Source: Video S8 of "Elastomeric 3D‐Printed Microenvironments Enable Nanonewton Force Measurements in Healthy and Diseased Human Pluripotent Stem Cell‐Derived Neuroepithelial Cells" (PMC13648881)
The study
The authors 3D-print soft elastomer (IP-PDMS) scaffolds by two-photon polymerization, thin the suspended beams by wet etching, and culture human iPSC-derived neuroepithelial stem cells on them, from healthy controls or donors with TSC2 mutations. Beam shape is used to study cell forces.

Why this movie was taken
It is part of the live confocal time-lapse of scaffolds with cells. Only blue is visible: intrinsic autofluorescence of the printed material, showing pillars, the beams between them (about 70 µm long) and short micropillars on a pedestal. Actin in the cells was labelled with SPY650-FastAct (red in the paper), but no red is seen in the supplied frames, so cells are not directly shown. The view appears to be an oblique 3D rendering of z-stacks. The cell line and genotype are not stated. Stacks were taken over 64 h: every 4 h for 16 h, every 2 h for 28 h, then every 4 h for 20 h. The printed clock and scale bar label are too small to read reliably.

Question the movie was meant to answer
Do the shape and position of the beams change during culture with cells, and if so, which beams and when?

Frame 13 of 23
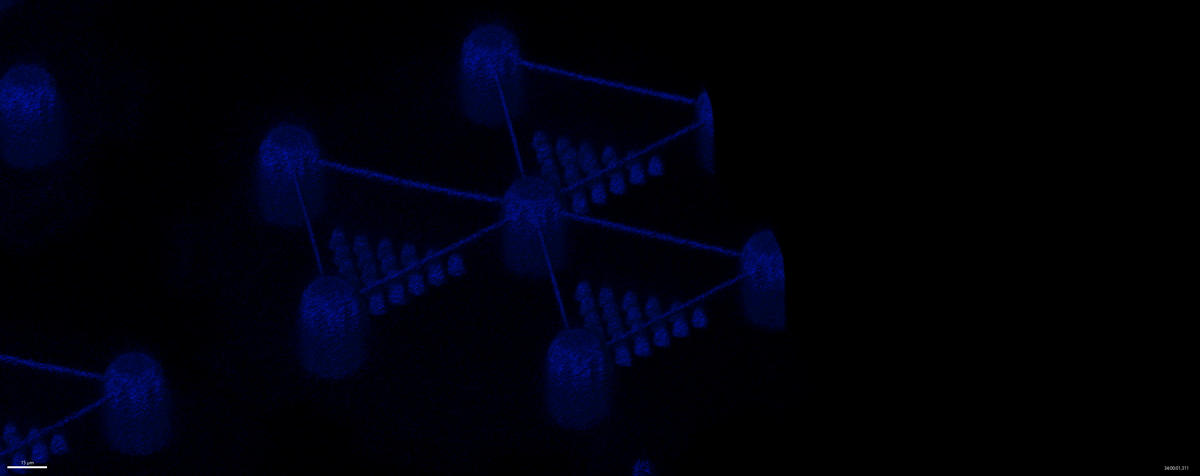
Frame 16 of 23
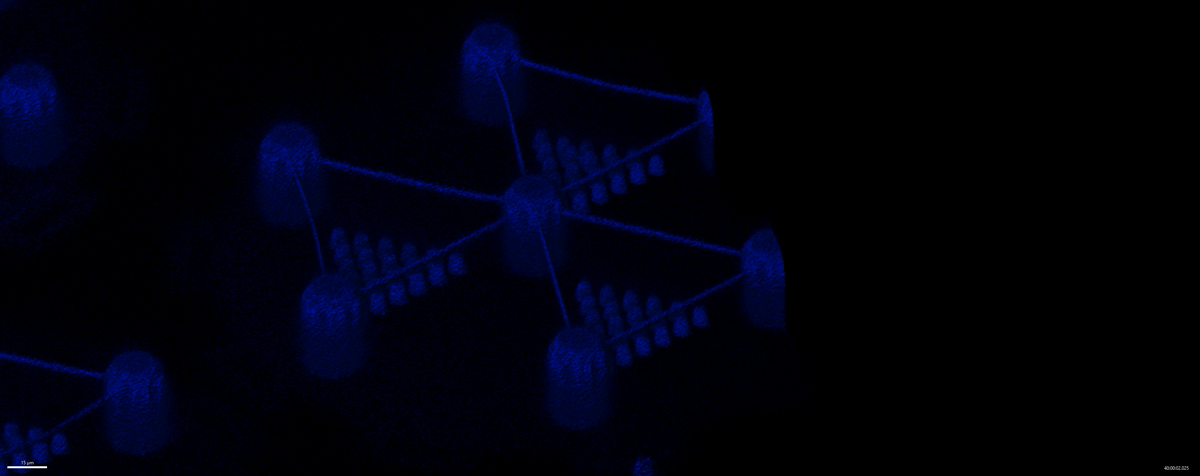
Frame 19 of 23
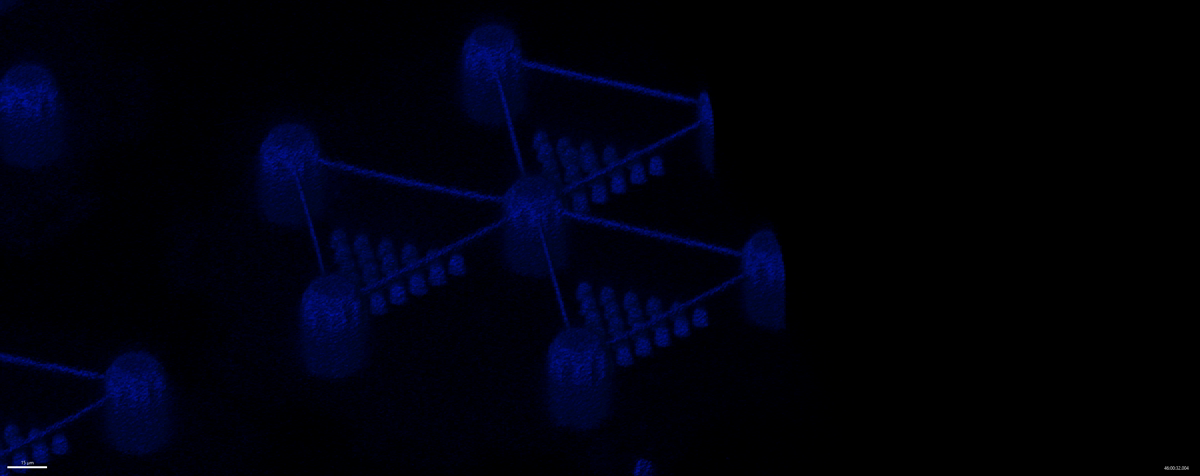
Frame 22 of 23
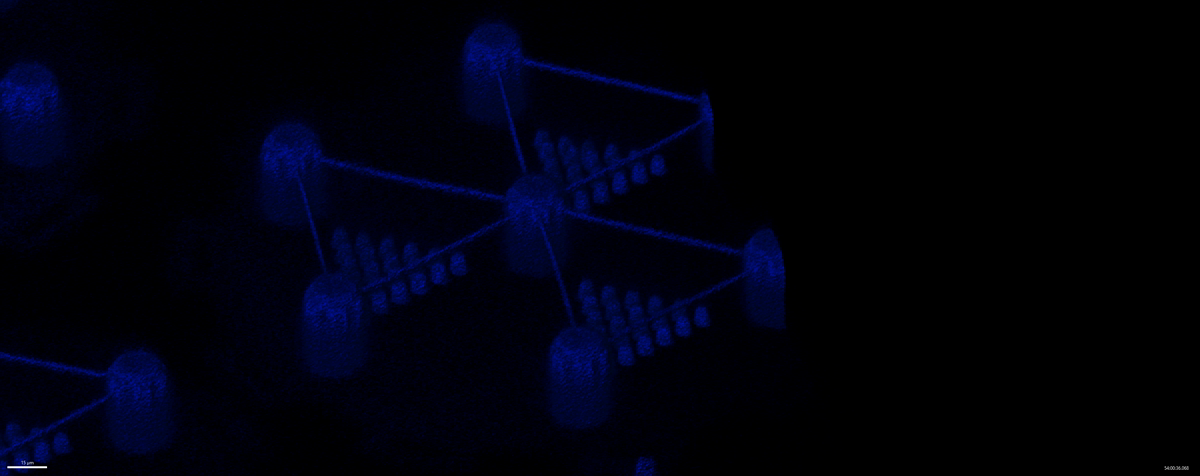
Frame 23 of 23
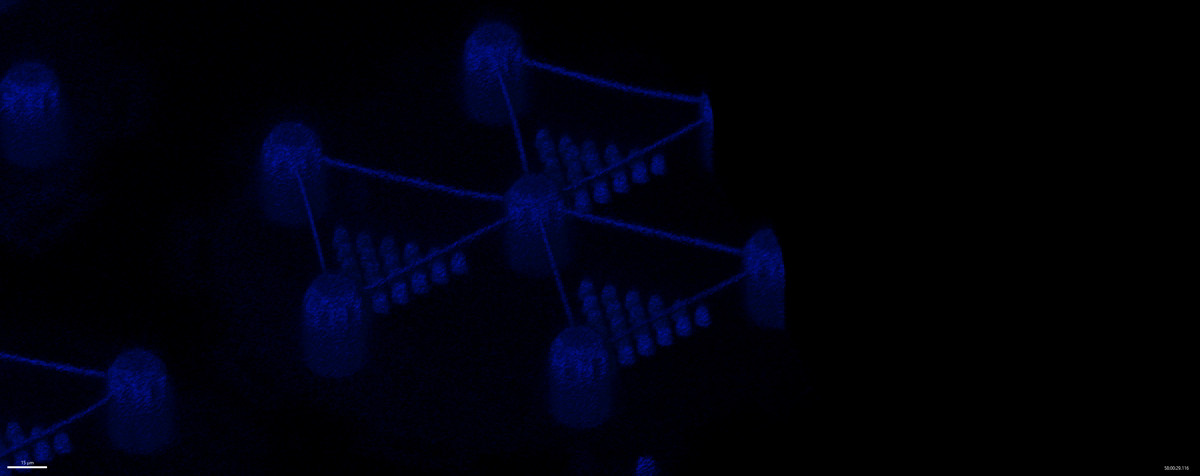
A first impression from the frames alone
One beam reverses its bending direction within about 4 h. The steep beam bows into the triangle at 44 h, is straight at 46 h, bows outward by about 0.6 µm at 48-50 h and is straight by 54 h (tracked against its own pillars in the notes, matched in Video S4). Video S7 shows actin moving from inside the triangle to its outer side over this time. Permanent set or swelling of the elastomer would not readily give opposite signs. Inference: either a cell crossed over the beam and re-attached outside, or a second cell outside was pulling all along and became dominant once the inner bridge failed. The second reading would mean straight beams can hide balanced opposing forces.

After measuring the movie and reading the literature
A printed beam bends inward, then outward
A soft printed beam in a culture of human neural stem cells bent 1.4 µm into its triangle and, six to eight hours later, about half a micrometre the other way, probably because the balance of cell pulls on it changed, although the cause was not tested directly.

Neural stem cells climbing on a printed soft scaffold bend its beams. In one beam of the upper triangle the bend reverses. In the top view (Video S4) its midpoint lies 1.43 µm into the triangle at 42 h, 0.92 at 44 h and 0.11 at 46 h, then 0.45 and 0.54 µm outside it at 48 and 50 h, is straight at 54 h and 1.03 µm inside at 58 h. Early scatter for this beam is 0.06 µm. Four of four choices of end points agree, and the oblique main movie follows the same course (r = 0.98). These are two renderings of one stack, so they exclude a viewing artefact but are not a biological repeat. The count is one beam on one scaffold. A weaker outward bow at 38 h may be a first reversal. One other beam of nine (UT low) also changes sign, weakly.

The cause was not tested: nobody cut a fibre, and no label follows a cell across the beam. The pixels say this. The inward spell coincides with an actin web filling the triangle, and the facing beam is pulled in too. Across the nine beams, actin is brighter on the side of bending in 35-38 of 43 bowed beam-frames, after bands were re-centred on the traced beam; an uncentred version gave a flattering 8 of 8 for this beam and was rejected. For this beam the inner excess is strong at 42-44 and 58 h and almost vanishes at 48-50 h. But the outer side is never brighter in the two outward frames (0 of 2), the beam is straight at 30 and 46 h despite a clear inner excess, and weighting for transverse fibres removes the relation. So the reader's statement that actin moved from inside to outside is not supported; a shift in balance is (probability 0.6).

The chief rival is buckling (0.25). At 48 h the flanking fibres run along the beam. Drawing the pillars together by tens of nanometres could bow a slender beam either way, by geometry, and these movies cannot resolve that. Permanent set or swelling is very unlikely: the beam returns to baseline between bows and stiffness was stable to 53 h.

The paper shows recoil to straight (Fig. S13), plots unsigned maxima (Fig. S14), calls its reading a net force and excludes multi-cell beams. Main figures could not be opened, only their captions. Related fibre assays show fibres bending toward the gripping cell. What is left is one beam passing through straight to the opposite sign: expected if the gripping side changes, and a caution against reading a straight beam as unloaded.

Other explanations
1) Axial squeeze and buckling of a slender beam: 0.25. For: at 48 h the flanking fibres run nearly along the beam (97 deg, coherence 0.53 outside; 93 deg, 0.38 inside; beam about 95 deg), the actin is nearly equal on the two sides when the beam is outward, and by geometry tens of nm of pillar approach would suffice. Against: at 50 h inner coherence is only 0.02; the inward phase fits a web pulling two beams together. Test needed: pillar separation to about 30 nm. Could not be run: scatter is about 0.1 µm with outliers of 0.5 µm, and the top pillar is clipped in S4.
2) Which cell did it (inside the leading reading): one cell crossing and re-attaching, or an outer cell already pulling. Outer actin is already present at 42-44 h, and everything rearranges between frames 18 and 19. Needs a cell-identity label and shorter intervals. Not decidable.
3) Force from cells at other depths or outside the bands, not seen in a projection: 0.1.
4) Swelling or set of the elastomer: 0.03. Beam returns to within 0.11 µm of baseline at 36, 46 and 54 h; stiffness was unchanged at 1, 24 and 53 h.
5) Drift, dimming, chord choice or oblique projection: 0.02. Measured against its own chord, seen in both views; the dim frames are about 4-6.

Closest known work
Nearest opened: PMC13648881 (source). Same: cells bend these beams, and beams recoil to straight in about 2 h (Fig. S13). Left as new: one beam going through straight to the opposite sign. PMC12557527 (opened, passages): photopolymerised suspended fibres bent by HUVEC, fibroblasts, macrophages and dendritic cells, with force maps over time; no reversal in the passages read. PMC7374753 (opened, passages): fibroblast lateral protrusions bend a neighbouring fibre toward the cell; no reversal in the passages read. PMC5829505 (search opening only, not opened): opposite tractions of settling barnacle and bryozoan on microposts; different question. Searches: checks. Only openly licensed titles and abstracts were searched, so absence is weak evidence.

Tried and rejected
First S8 trace followed a wrong line behind the central pillar; redone on the visible part. Near-beam actin test with bands fixed on the straight chord gave 39 of 43, and 8 of 8 for this beam; rejected as circular, because a bowed, actin-coated beam can enter its own band; after re-centring it is 35-38 of 43, 6 of 8 for this beam, and 0 of 2 for its outward frames at 48-50 h. Transverse-fibre weighting: no correlation for this beam. Pillar separation: too noisy. Earlier statements withdrawn: 'other beams stay straight' (7 of 9 bow by 0.4 µm or more) and 'bows whenever actin is near' (30 h is straight with actin near). A view of folder other6 was refused because it had not been opened.

